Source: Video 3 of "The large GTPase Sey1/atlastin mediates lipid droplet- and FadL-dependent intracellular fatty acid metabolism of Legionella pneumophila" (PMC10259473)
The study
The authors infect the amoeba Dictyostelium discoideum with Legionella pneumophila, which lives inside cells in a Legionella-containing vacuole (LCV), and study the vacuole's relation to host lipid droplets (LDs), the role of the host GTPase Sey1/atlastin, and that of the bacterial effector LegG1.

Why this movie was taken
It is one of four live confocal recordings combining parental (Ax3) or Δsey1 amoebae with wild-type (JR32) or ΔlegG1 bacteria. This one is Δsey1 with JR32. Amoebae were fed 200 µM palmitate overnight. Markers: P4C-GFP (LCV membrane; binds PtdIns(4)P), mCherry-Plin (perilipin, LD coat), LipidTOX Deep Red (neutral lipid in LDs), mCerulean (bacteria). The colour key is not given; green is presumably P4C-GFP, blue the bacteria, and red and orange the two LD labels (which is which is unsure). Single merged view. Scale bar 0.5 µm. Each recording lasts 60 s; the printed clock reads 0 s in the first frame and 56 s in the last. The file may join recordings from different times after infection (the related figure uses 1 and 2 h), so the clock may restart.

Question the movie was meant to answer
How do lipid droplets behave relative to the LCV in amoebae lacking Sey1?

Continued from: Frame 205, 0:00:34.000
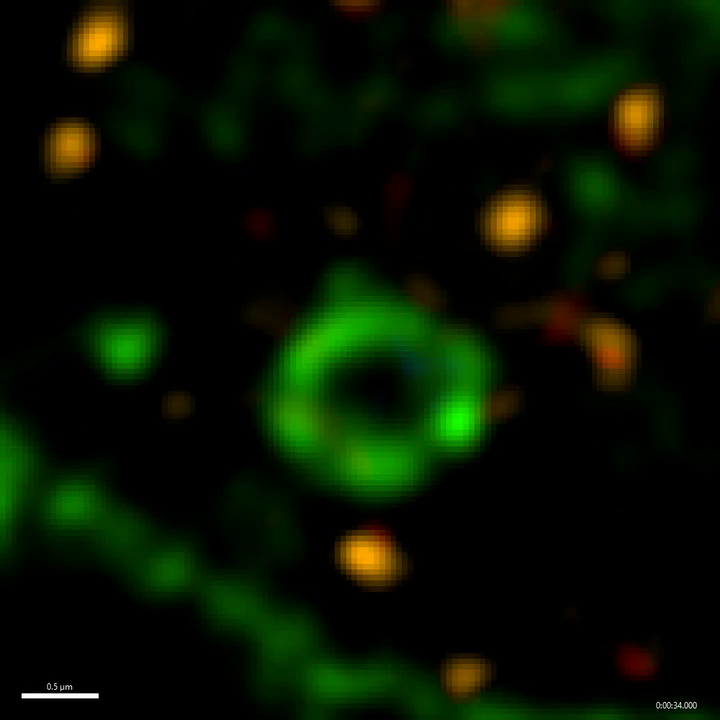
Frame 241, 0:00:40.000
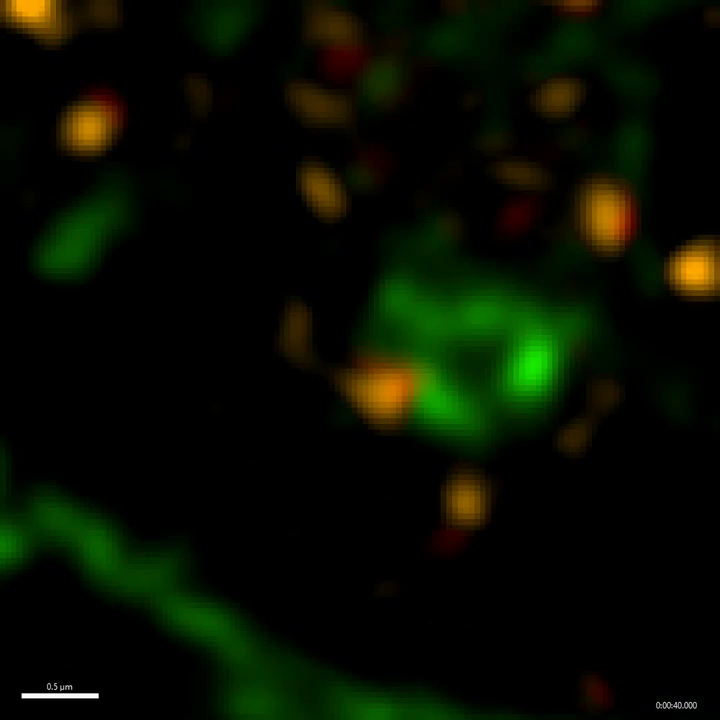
The vacuole goes on shuttling and ends about 0.6 µm farther into the cell, with droplets at its PM-facing side throughout. It steps toward the presumed plasma membrane, meeting a free droplet at 35 s, then jumps about 0.6 µm away. That droplet moves only about half as far, opening a gap, yet by 40 s it has made a similar net journey and lies fairly close again. This looks like a loose companion carried by shared flow, not firm attachment.

A different LD signal overlaps the PtdIns(4)P membrane from 36 s, strengthens at 37 s and remains within about 25° of one site through 39 s despite another step back and forth, favouring contact without Sey1. At 40 s, after the LCV has jumped about 0.5 µm sideways, a bright droplet presses against the rim roughly 90° farther round. If it is the same droplet, the vacuole moved past it and the contact slipped; a newcomer is at least as likely.

P4C-GFP is weak under this droplet, perhaps indented, but the ring is patchy and mCerulean is absent, so a grazing cut is likelier. Faint LD signal inside the rim at 38 s leaves no lasting droplet in the lumen, so uptake remains unshown.

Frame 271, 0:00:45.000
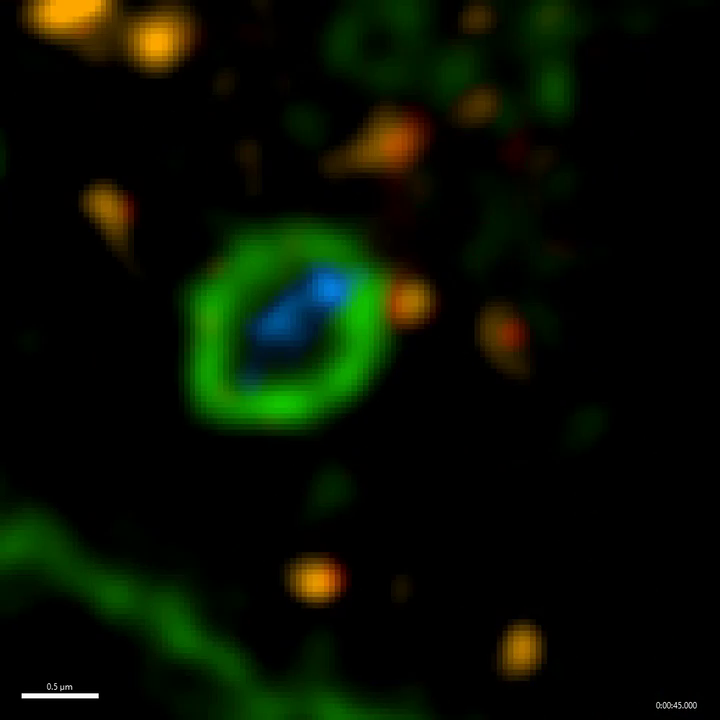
The vacuole switches from shuttling to a sustained run of about 1.2 µm, mostly parallel to the presumed plasma membrane, and carries droplets with it. The PtdIns(4)P patch and at least one droplet farther inside the cell travel broadly the same way, while free droplets nearer the plasma membrane make little net movement at 43 to 45 s. Sheared cytoplasmic streaming could explain this, perhaps with motor pulling.

The PM-facing droplet keeps its site against the LCV from 40 to 43 s. It overlaps the PtdIns(4)P membrane at 44 s and is nearly gone at 45 s, having probably slipped above or below the plane. A second droplet touches the original flank at 42 s, shifts about 25° along the rim by 43 s, and LD signal then stays at that site, as a weak streak at 44 s and a droplet at 45 s. Its partner does not turn with it at 43 s, so it probably slid or was replaced. Two-sided contact during this run strengthens the case for Sey1-independent tethering, although flow contributes.

By 42 s the membrane under the first droplet is clearly labelled, so its earlier weakness was probably a grazing cut. At 45 s a bright mCerulean rod fills a closed ring, with no droplet visible in the lumen.

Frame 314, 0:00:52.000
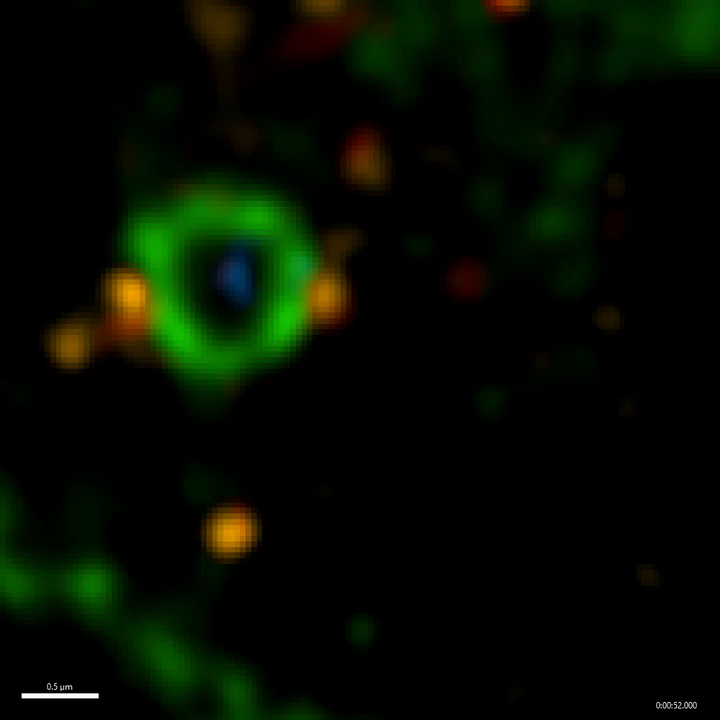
The amoeba's vacuole slows after its run, and one lipid droplet stays against its membrane for the full 7 s, the clearest long association so far. The LCV steps about 0.3 µm, hovers from 46 to 49 s, swings about 0.25 µm toward the presumed plasma membrane at 50 s and back at 51 s, then steps again by 52 s. The droplet on the original flank goes with it each time, staying within about 20° of one rim site and varying by only about 0.15 µm in its distance from the vacuole's centre. A droplet near the presumed plasma membrane, if it is one object, varies by about 0.5 µm and does not join the swing at 50 s. Shared flow is thus a weaker explanation, and a tether without Sey1 a stronger one.

By 51 s the bacterium and droplet have both turned slightly the same way, so the unit may have rolled. The brighter bacterial end lies near the contact, perhaps by chance.

At 52 s, two droplets appear on the opposite side, one touching the PtdIns(4)P membrane; they may have arrived or come into focus. Faint LD traces beside the bacterium, as at 47 s, do not persist, so uptake remains unshown.

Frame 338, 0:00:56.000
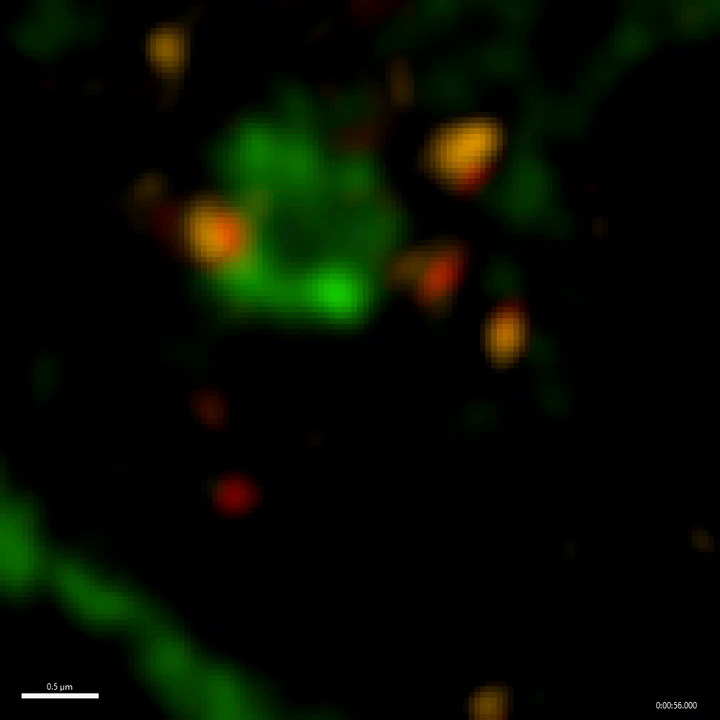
The amoeba's vacuole moves about 0.6 µm, mostly deeper into the cell, and its droplet partner changes. The droplet held for 7 s slides progressively along the rim, from about 10° to about 50° round between 52 and 55 s, dimming as it goes, and is gone at 56 s. Such steady progress suggests one droplet that slid and then detached or left the plane, so the earlier tether looks reversible. The newcomer on the opposite flank does not turn with it and stays within about 30° of one site throughout. The droplet near the presumed plasma membrane makes a much smaller net move, so uniform flow is an unlikely cause, though local flow remains possible.

A fine LD thread joins two droplets at 53 s but is gone at 54 s, probably motion during scanning. P4C-GFP is weak beneath the newcomer at 54 s but overlaps it at 55 s, and the filled lumen at 56 s suggests a grazing cut.

Without Sey1, droplets can still associate with the LCV, repeatedly and for seconds, but uptake is not shown. Whether contact is weakened needs the parental recording.

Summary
In this Sey1-lacking amoeba, *Legionella* lives in a vacuole whose membrane carries PtdIns(4)P, seen as a P4C-GFP ring for most of the minute. Host lipid droplets, probably enlarged or multiplied by palmitate, move around it and repeatedly meet its cytoplasmic face. The LCV steps back and forth by up to about 0.7 µm, mainly toward and away from the presumed plasma membrane (0–40 s), runs about 1.2 µm mostly parallel to it (40–45 s), slows, then moves deeper into the cell (52–56 s). Droplets keep returning to two parts of the rim. One is a flank next to the bright end of the bacterium (0–12, 17–18, 29–32 and every second of 42–53 s); the other is the broad side facing the plasma membrane (notably 7–9, 13–15, 24–29, 35–44 and 52–56 s). The rim facing the cell interior stays almost bare, although free droplets are just as dense a little farther out on that side. Breaks in the ring and fading of mCerulean come and go together, fitting changing focal planes rather than rupture or bacterial damage. The clock runs continuously, so this shows one minute, not infection progress.

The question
The movie answers it partly. Without Sey1, droplets remain mobile and can still associate with the LCV. One stays at one rim site for 7 s (45–52 s) while the LCV swings about 0.25 µm out and back, then slides off over 3 s. Keeping station, and returning to preferred sites, suggest a loose, reversible tether; shared flow, crowding on the interior side and out-of-plane overlap remain possible. Many contacts fade or shift within seconds, and at 34 s a close droplet is left behind. LD signal inside the ring, as at 18 s, never becomes a lasting luminal droplet, so uptake is not shown. In the parental recording, droplets are larger and clump between the LCV and the plasma membrane, yet they do not cover more of the LCV rim than here. With one vacuole per recording this cannot show whether losing Sey1 makes contacts rarer, shorter or weaker; that needs counts across many cells.

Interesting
1. The LCV reverses sharply (6, 33–34 s) and runs at 40–45 s while some nearby droplets barely move. In other work, LCVs with wild-type bacteria move along microtubules in *Dictyostelium*, and those lacking LegG1 nearly stall (PMC3777869). These bacteria have LegG1, so microtubule-based pulling is plausible, but no microtubules are labelled here and local streaming could contribute. Track LCVs in 3D with inert particles and labelled microtubules, with nocodazole or latrunculin.

2. Droplets meet one flank and the plasma-membrane side of the LCV but almost never its interior-facing rim. Membrane domains with tethers, or other organelles blocking the interior side, could explain it. The pattern is clear in this cell, its cause is not. Map contact sites in 3D in many cells, with ER and Golgi markers.

3. P4C-GFP concentrates in spots on the LCV (34, 56 s) and in a compact patch nearby (18, 34 s). LCVs are known to capture PtdIns(4)P-rich Golgi-derived vesicles (PMC6299486), so docked or nearby vesicles are plausible; folds or membrane domains are alternatives. No fusion was seen. Fast volumetric imaging with Golgi and endosome markers, plus correlative electron microscopy, would distinguish these.

